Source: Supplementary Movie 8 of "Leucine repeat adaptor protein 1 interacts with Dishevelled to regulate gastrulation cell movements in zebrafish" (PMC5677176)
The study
The authors made zebrafish lurap1 mutants with TALENs (a frameshift early in the protein) and study what Lurap1, an adaptor protein previously linked to migration of cultured cells, does in the cell movements of gastrulation.

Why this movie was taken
It is part of a set comparing single notochord cells of different genotypes and treatments; a wild-type cell is filmed separately. Here the cells are maternal-zygotic lurap1 mutant (MZlurap1), lacking both maternal and zygotic functional Lurap1. Labelled donor cells were transplanted at sphere stage to the margin of an unlabelled recipient of the same genotype, so only the donor cells are visible. Cells located in the notochord were filmed live at about 90% epiboly. Green is membrane GFP (cell outline and protrusions); red is Histone2B-RFP (nucleus). Single panel, anterior at the top. The methods give one image every 15 or 30 s for 15 or 30 min; which applies here is not stated. No clock or scale bar is visible in the frames supplied.

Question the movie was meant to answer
What shape do notochord cells without Lurap1 have, and what protrusions do they make, where and in which directions, over time?

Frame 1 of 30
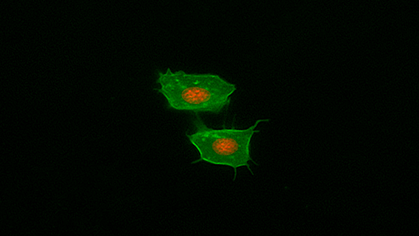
The two labelled cells are chordamesoderm, the future notochord, late in gastrulation, when this tissue normally narrows across the midline and lengthens from head to tail. In wild-type embryos, planar cell polarity signalling helps these cells elongate mediolaterally and concentrate actin-based protrusions at their medial and lateral ends, so that they wedge between neighbours. Lurap1 is an adaptor; in cultured cells it links the kinase MRCK to myosin 18A, supporting actomyosin flow and protrusion, and in zebrafish it also interacts with the polarity protein Dishevelled (PMC8699034). Here donor and host both lack it, so the dark surroundings are presumably packed with unlabelled mutant cells, and the test is whether shape and protrusion direction survive.

Both cells are in interphase, with Histone2B-RFP filling intact oval nuclei. The anterior cell still elongates mediolaterally, to nearly twice its anteroposterior length, and its small spikes and ruffles cluster at one mediolateral end. The posterior cell is also elongated mediolaterally, but less, at about one and a half times, and is angular. Its protrusions are less confined: thin, filopodium-like processes leave its corners laterally and posteriorly, and fainter ones, with a broader sheet, reach anteriorly toward the other cell. Mediolateral elongation is therefore not abolished, but protrusions in the posterior cell look poorly restricted. One frame cannot show whether this persists or differs from wild type.

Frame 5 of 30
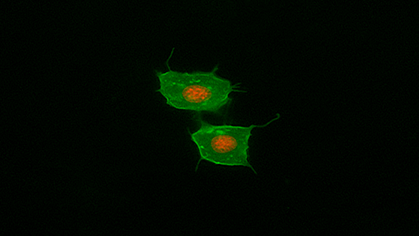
Both mutant cells are rebuilding their filopodia faster than they change shape, so actin-based protrusion clearly does not require Lurap1. From a small spike at one anterior corner, the anterior cell grew a long, thin process pointing mainly headward, which then kinked. It also raised a shorter anterior process near its other side and put out several fine filopodia from the opposite mediolateral end. Its protrusions are therefore no longer clustered at one end, as they were in the first frame.

The posterior cell steadily lengthened the filopodium at one anterior corner, directed laterally and slightly anteriorly, and its tip is now hooked. Meanwhile its posterior processes thinned out: the one midway along that side shortened and vanished, leaving one at each posterior corner. Such growth and loss probably reflects actin polymerising at tips against retrograde flow and contraction. The bends may come from contact with unseen neighbours.

The cell bodies barely moved. The anterior one kept its shape, and the posterior one narrowed slightly across, from about 1.5 to 1.4 times as wide as long, so this protrusive activity has not produced visible elongation or intercalation.

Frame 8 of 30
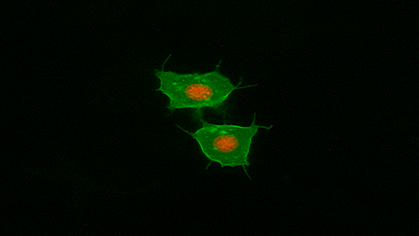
Both mutant cells keep replacing filopodia at the same corners, but new processes take different directions from the ones they replace, so the sites of outgrowth persist better than its direction. At one anterior corner of the posterior cell, the hooked lateral filopodium steadily shortens while a bud beside its base grows into a second process pointing headward. At the opposite corner, small spikes give way to a long filopodium directed laterally and anteriorly. A posterior process forks, leaving a branch that points more tailward.

The anterior cell draws its several lateral filopodia down to one long process and a short, thicker one at a more tapered end, while its headward process straightens and shortens. These corners may be junctions where unseen neighbours meet, giving filopodia space to extend.

The posterior cell's tailward edge has narrowed and become scalloped, perhaps through local contraction. Both nuclei hold their positions, so neither cell has visibly intercalated.

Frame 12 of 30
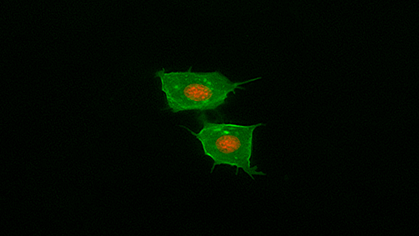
The two mutant cells now diverge in polarity: the anterior cell concentrates its protrusions at one mediolateral end again, though at the end opposite the first frame's cluster, while the posterior cell builds its largest one at a tailward corner. In the anterior cell, both headward filopodia withdraw, leaving little more than a fresh spike between them and small spikes at one anterior corner. At its tapered lateral end, the short, thicker process lengthens until it matches the earlier long one, which then disappears as a separate process within one frame, either withdrawn or bundled into its neighbour. Mediolateral bias can therefore return without Lurap1, but its side is not fixed.

In the posterior cell, the paired filopodia at one anterior corner converge and shorten to a single lateral point. At the posterior corner on that side, a single filopodium acquires a broad base, then splits into a small branched sheet reaching tailward and laterally, probably as branched actin adds to bundled filaments. Nearby tailward spikes withdraw and regrow. That corner is drawn out, yet the nucleus barely shifts, so there is still no clear intercalation.

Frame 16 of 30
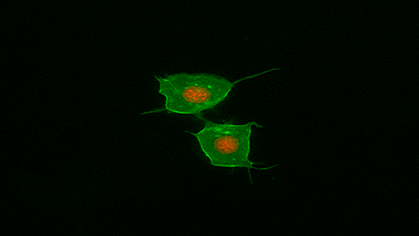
The anterior mutant cell becomes bipolar, with one long filopodium at each mediolateral end. At its tapered end, the dominant filopodium lengthens steadily while its smaller companions withdraw. At the opposite end, a new process grows laterally from the tailward corner, and the headward spike disappears. This cell can therefore align protrusions mediolaterally without Lurap1, at least for a time.

The posterior cell remains multidirectional. Its small branched sheet resolves within a frame or two into separate filopodia, one lengthening laterally and another pointing tailward, probably as the web of branched actin between bundles collapses. Spikes at its other tailward corner withdraw, and the scalloped edge between the corners straightens under a smooth cortex, consistent with tension. The faint process facing the anterior cell sharpens into a narrow bridge that seems to reach it, though contact is uncertain because focus may have changed.

Neither nucleus moves appreciably and neither body elongates. The posterior cell has in fact lost most of its mediolateral elongation, falling to about 1.2 times as wide as long from about 1.5 in the first frame. Longer lateral filopodia have yet to produce visible intercalation.

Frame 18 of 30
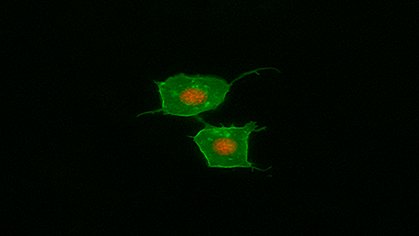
The posterior mutant cell moves its protrusive activity from a tailward corner to the headward corner on the same side. Its tailward filopodium shortens to a stub over two frames, and the lateral one beside it draws in slightly. Meanwhile the hooked process at the headward corner widens into a small ruffled sheet with several spikes, and short spikes rise along the adjoining headward edge. Local branched-actin assembly could produce this, perhaps drawing on actin freed by the withdrawal, but the posterior cell still shows no stable mediolateral bias.

The anterior cell keeps its bipolar pair. The filopodium at its tapered end keeps lengthening while its tip curves and a short side branch sprouts from the shaft. The opposite one holds its length: its tip lies further out only because the cell edge has shifted the same way. The body still does not stretch between them; the tapered end even blunts a little, so these filopodia are probably not transmitting much traction. The faint bridge between the cells persists, which makes a real process more likely, though it does not prove contact.

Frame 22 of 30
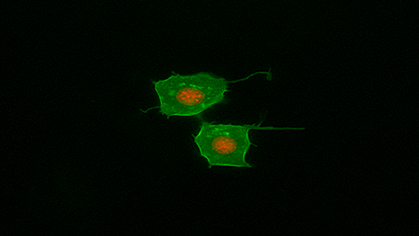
The posterior mutant cell resolves its ruffled headward corner into one dominant lateral filopodium, which lengthens at a nearly even rate to about the width of the cell body. Such steady growth fits sustained actin polymerisation at the tip of a bundle, perhaps one organised from the branched network that preceded it. The companion spike pointing headward stays short and faint, while the lateral filopodium at the tailward corner withdraws completely. This cell can thus make a strong lateral protrusion without Lurap1, although mainly on one side. Between the corners, a small new spike forms and the edge beside it bows inward, suggesting local cortical tension.

The anterior cell's bipolar pair weakens: the filopodium at its tapered end curls, gathers into a small knob at its tip and draws back, and the opposite one shortens and bends. Short spikes appear beside the tapered end and on the headward edge. Its alignment was therefore temporary in strength, and neither nucleus follows the protrusions.

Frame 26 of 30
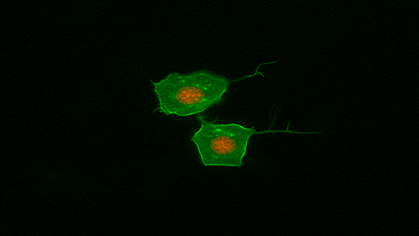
Both mutant cells now put their longest protrusions out toward the same lateral side, so lateral outgrowth without Lurap1 can persist, though one-sidedly. The posterior cell's lateral filopodium grows longer than the cell body is wide. Its headward companion now branches from the shaft, beyond the corner, and a second side spike has formed further out, perhaps from local actin nucleation along the shaft.

The cell body changes outline without elongating: the headward corner is drawn into a slight taper, the opposite flank becomes pointed, and the tailward edge narrows as its spikes and the spike between the corners withdraw, yet the body stays only about 1.2 times as wide as long. Traction on the filopodium or tailward cortical contraction could explain the new corners. The process facing the anterior cell thickens and sharpens, but contact remains unproven.

In the anterior cell, a new branch grows laterally and headward from the knobbed tip, reversing the retraction, while the knob thins into a short side branch. The opposite filopodium shrinks to a stub, ending the bipolar pair. Neither nucleus shifts appreciably, so intercalation is still not evident.

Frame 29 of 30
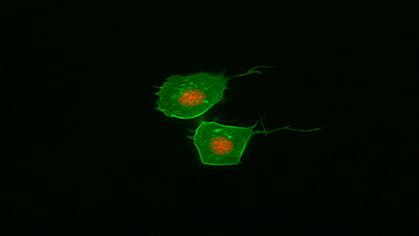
The two mutant cell bodies draw close together, while both keep their long lateral filopodia but stop lengthening them. The anterior cell's tailward edge rounds out and the posterior cell's facing headward corner rises toward it, so the gap between the bodies shrinks by at least a third. The process that spanned the gap shortens to a faint knob because its base advances, so this is not clear evidence of detachment; contact remains unproven. The approach comes from the edges, since both nuclei stay nearly still. It runs head to tail, so it is not mediolateral intercalation.

The posterior cell's filopodium holds its length but kinks where its outer side spike shrinks to a nub, so tip growth is probably now balanced by inward flow. A new headward spike grows from the corner at its base, and the side branch on the shaft swings toward it. On the opposite flank, the point blunts and gives rise to several fine spikes. The straight headward edge suggests cortical tension.

In the anterior cell, the filopodium's two branches close toward each other and the stub's side becomes serrated with spikes. Neither cell restores a matched bipolar pair, and the anterior body becomes rounder, about 1.6 times as wide as long.

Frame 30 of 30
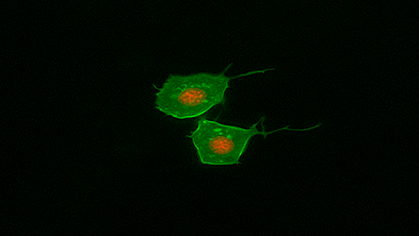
The mutant cells end the movie still remodelling filopodia around their long lateral ones. In the anterior cell, the two branches of the lateral filopodium have closed into a single shaft with a small nub, probably by zippering of their actin bundles or withdrawal of the side branch. The headward spike beside it lengthens clearly, while most spikes at the opposite end shorten, leaving one longer, curved process.

In the posterior cell, the corner spike and the shaft's side branch now meet at their tips, and the membrane at their base spreads into a small web, drawing the corner into a taper. The opposite flank comes to a point again with fewer spikes, so its earlier blunting was a fluctuation. A faint process lengthens headward toward the anterior cell, and the two bodies remain close, separated at one corner by only about a third of the gap seen at the start.

Neither nucleus shifts appreciably. These two cells without Lurap1 protrude vigorously and can favour lateral directions, but they neither confine protrusions there nor elongate steadily. The wild-type cell filmed separately is two and a half to three times as wide as long, with smooth headward and tailward edges and visible protrusion only at its mediolateral ends, so the mutant pair looks less polarised, although one control cell cannot settle it.

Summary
Chordamesoderm cells normally elongate mediolaterally and use protrusions to wedge between neighbours, narrowing and lengthening the future notochord. Here two interphase MZlurap1 cells, surrounded by unlabelled mutant neighbours, remodel their protrusions continuously with little net movement. No clock is visible, so times are frame numbers; of the stated settings only 30 s for 15 min gives 30 images, so a frame is probably about 30 s.

In frames 1–8, filopodia grow and withdraw at recurring corners but point laterally, headward and tailward. By frames 12–16, the anterior cell concentrates its filopodia into a mediolateral pair, while the posterior cell builds a tailward sheet that resolves into filopodia. Around frame 18, the posterior cell shifts activity to a headward corner, which yields one dominant lateral filopodium by frame 22. The anterior pair weakens and is lost by frame 26. Both cells finish (frames 26–30) with a long filopodium toward the same lateral side and shorter spikes elsewhere.

Neither body gains elongation; both become rounder. The nuclei keep nearly the same spacing, so no intercalation between this pair is visible, but the facing edges bulge together late (frames 26–30), cutting the gap between the bodies to about a third of its starting width.

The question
The movie answers partly. These cells are angular to oval. The anterior one starts nearly twice as wide mediolaterally as it is long (about 1.85) and falls to about 1.6 by frames 27–29 (1.7 at the end). The posterior one drops from about 1.5 to 1.2 by frame 16 and stays a changing polygon. Both make mainly thin filopodia, sometimes branched, with occasional small sheets. Protrusions point in several directions in frames 1–8, as a mediolateral pair in the anterior cell in frames 16–18, and mostly toward one lateral side in frames 22–30, with headward spikes persisting. Lurap1 is therefore not required for protrusion or for transient mediolateral bias. The wild-type cell filmed separately starts about 2.4 times as wide as long, reaches about 3, keeps smooth headward and tailward edges, and visibly protrudes only at its mediolateral ends, although haze could hide thin filopodia there. The mutant cells are thus less elongated and less confined in protrusion, but one control cell and two mutant cells cannot establish how general this is.

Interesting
1. Both cells direct their longest filopodia toward the same side (frames 26–30). They may share a cue, such as the midline or a notochord boundary, or this may be chance. In zebrafish mutants of the polarity gene knypek, axial cells near the notochord boundary regain mediolateral orientation, so a boundary cue can act without full planar cell polarity (PMC5882663). The observation is firm, its meaning uncertain. Label the boundary and score many cells against their distance from it.

2. Membrane-GFP puncta lie mostly headward of the nucleus in the posterior cell, about 65–85% of their signal throughout, although only 50–66% of the cytoplasm lies there. The anterior cell has a headward arc of puncta too, but no more than its off-centre nucleus would predict. If they are Golgi or endosomes, some anteroposterior polarity may survive without Lurap1. I am moderately sure of the position in one cell, not of the identity. Co-label Golgi, endosomes and centrosomes, alongside Prickle, in wild-type and mutant cells.

3. Sheets and filopodia interconvert: a tailward sheet splits into filopodia (frames 12–16), a ruffled corner yields one long filopodium (18–22), and side branches form on shafts (18, 26). Branched actin may seed bundles. The shape changes are clear, but the mechanism is a guess because actin is unlabelled. Image an actin reporter while acutely inhibiting Arp2/3 or formins.

